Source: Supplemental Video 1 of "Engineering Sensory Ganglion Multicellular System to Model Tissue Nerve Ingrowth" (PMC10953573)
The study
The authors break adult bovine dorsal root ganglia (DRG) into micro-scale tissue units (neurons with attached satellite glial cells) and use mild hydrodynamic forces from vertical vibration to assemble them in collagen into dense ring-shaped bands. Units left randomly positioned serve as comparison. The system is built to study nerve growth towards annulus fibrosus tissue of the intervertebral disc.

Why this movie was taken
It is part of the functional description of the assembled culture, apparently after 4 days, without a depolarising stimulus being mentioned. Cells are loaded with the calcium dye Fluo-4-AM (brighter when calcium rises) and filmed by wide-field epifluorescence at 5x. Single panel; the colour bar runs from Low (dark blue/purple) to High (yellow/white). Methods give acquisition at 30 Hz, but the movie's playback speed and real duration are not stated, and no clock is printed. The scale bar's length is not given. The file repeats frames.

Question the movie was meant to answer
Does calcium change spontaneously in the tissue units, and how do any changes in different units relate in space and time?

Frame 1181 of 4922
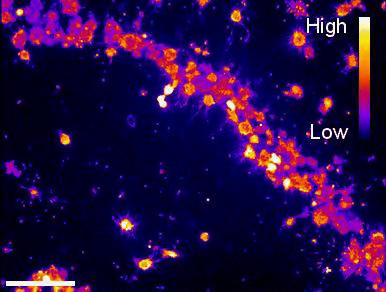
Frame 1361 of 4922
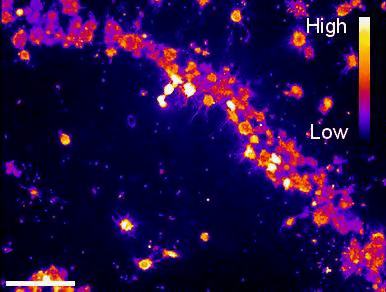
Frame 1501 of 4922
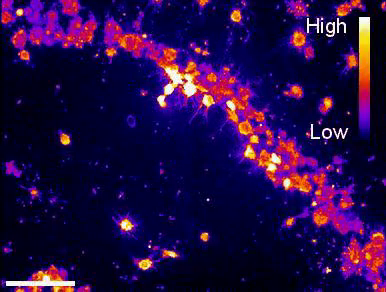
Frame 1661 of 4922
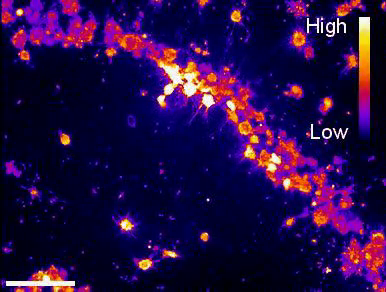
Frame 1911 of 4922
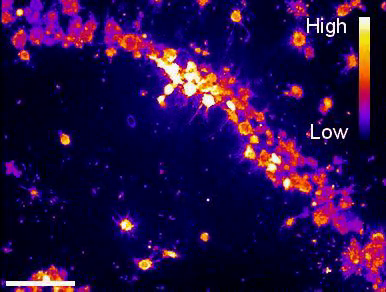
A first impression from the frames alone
The apparent origin cell loses signal as the wave leaves it and never returns to its starting level. Seen: the outermost chain cell is near the top of the scale before the event, begins to darken on its outer side by about 1406, when its chain neighbours are saturated, and ends far below its starting level. The touching cell also ends lower. The third chain cell recovers to about its starting level or slightly above, so the loss is confined to the chain's outer end. Established: a cell whose membrane fails can lose Fluo-4 and release ATP and potassium. Inference: rupture or permeabilisation of one calcium-loaded cell may have started the wave, so 'spontaneous' activity could be a damage response. Relaxation from high resting calcium is the main alternative.

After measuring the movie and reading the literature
One cell at wave's start goes lastingly dark
In one film of cow sensory-nerve cells, a calcium wave said to be spontaneous starts at a chain end where one very bright cell, alone among 81 bright spots measured, loses most of its signal for good, which suggests but does not prove that a failing cell set off the wave.

No test of membrane failure can be run on this file: there is no death dye, no calcium-insensitive dye, and the key cell is clipped at the top of the scale. What follows is what the pixels allow.

The wave starts at a short chain of cells on the band's inner edge. The outermost cell, C1, falls from 240 to 73 on a 255 display scale and stays there; the touching cell ends at 141 from 200; the third ends slightly above its start. The first reader's observation is confirmed. C1 is the only one of 81 bright spots with a large lasting loss; the next worst loses under 10. Of 13 spots that began near the top, the other 12 kept their level. General bleaching, focus drift or rescaling therefore do not explain it, and ordinary relaxation is less likely, though not excluded.

I looked for escaping dye. A faint glow does appear in the gel below C1, persists while C1 darkens, and widens. But a census of 46 gel-facing spots found two others with a similar glow and no signal loss, and outward delays occur beside ordinary recruited cells too. Glare and out-of-focus responders may produce much of it. The glow is weak support only.

Order is also unresolved. Across nine settings, onset is 937-991 for C1 and 919-1000 for C2; 1009-1081 for the glow and 1027-1090 for C3. C1's visible fall follows the rise of three further cells. For a local start, arrival time rises with distance from C1 across the band (Spearman 0.94), though the best centre lies 5-15 pixels aside, and the relation is straighter than diffusion alone predicts. A relay by recruited cells is likely.

So the loss and its place are seen; membrane failure (about 60%) and a triggering role (about 40%) are inferred. The random-culture movie has no wave and no such loss among 85 spots, and its one clear transient recovers. There is one event in one assembled movie.

The source paper calls this crosstalk. Fig 3c shows C1 bright then dimmer without comment; Fig 3d seems to select it; Fig 3e shows no lasting fall. Viability in Fig 2 is from day 2, and Fig 9 is another experiment. The nearest opened result is a laser-killed heart cell that loses Fluo-4 signal while neighbours rise. New here is only that a similar pattern occurs without deliberate injury, in the paper's displayed example of spontaneous communication. Propidium iodide, a calcium-insensitive dye and apyrase would decide.

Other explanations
1. C1 relaxes from high resting calcium without leaking, about 30%. For: C1 began near the top; C2 also ends below start; the glow can be explained otherwise. Against: 12 of 12 other high-resting spots, including recruited C3, keep or regain their level, and the fall is to less than a third on the display scale.
2. The glow is wide-field glare, scatter or out-of-focus responding cells, about 50% as its main source. For: similar glows at two other sites and outward delay beside other cells; clipped sources; poor model fit. Against: it persists while C1 darkens and is stronger below C1 than left of C2. This rival removes the leak evidence, not the loss.
3. Fine glial or nerve processes near C1 respond; likely for the streaky part between C1 and N5.
4. C1 is lost during a wave begun by C2 or a shared stimulus, about 30%; compatible with membrane failure. C1 and C2 onsets overlap.
5. Bleaching, focus, drift or rescaling: under 2%, as 80 of 81 spots changed by less than 10 downward.
6. C1 lifts or moves out of focus: not excluded by measurement; a dim remnant stays in place. About 8%.

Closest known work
Nearest opened: PMC7771078 (passages read). Laser-killing one Fluo-4-loaded heart cell gradually depletes its signal while neighbours' calcium rises in a wave and recovers. Same: origin cell darkens, neighbours rise and recover. Differs: deliberate injury, heart cells. Left as new: an uninjured-by-design event in assembled adult ganglion tissue that was reported as crosstalk.
PMC10899329 (passages read): damage-evoked calcium waves in cochlea and skin involving extracellular ATP, slowing with distance; laser damage, other tissue.
PMC8307140 (passages read): lysis of single fragile cells gives discrete ATP bursts; hypotonic shock, no ganglion wave.
Not opened, abstract openings only: PMC5640625 (astrocyte waves), PMC11024818 (satellite glia in vivo).
From memory only, not found: spontaneous point-source ATP bursts in astrocytes with transient permeability.

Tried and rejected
Bleaching, focus and drift as general causes: rejected by the 81-spot census. A standard Fire colour table fitted poorly; the printed bar was used. My first claim that the spreading glow is unique to C1 and precedes C3 is withdrawn: two other sites match it and onset ranges overlap. Purely diffusive arrival: straight line fits better. A dye balance could not be made because C1 is clipped.

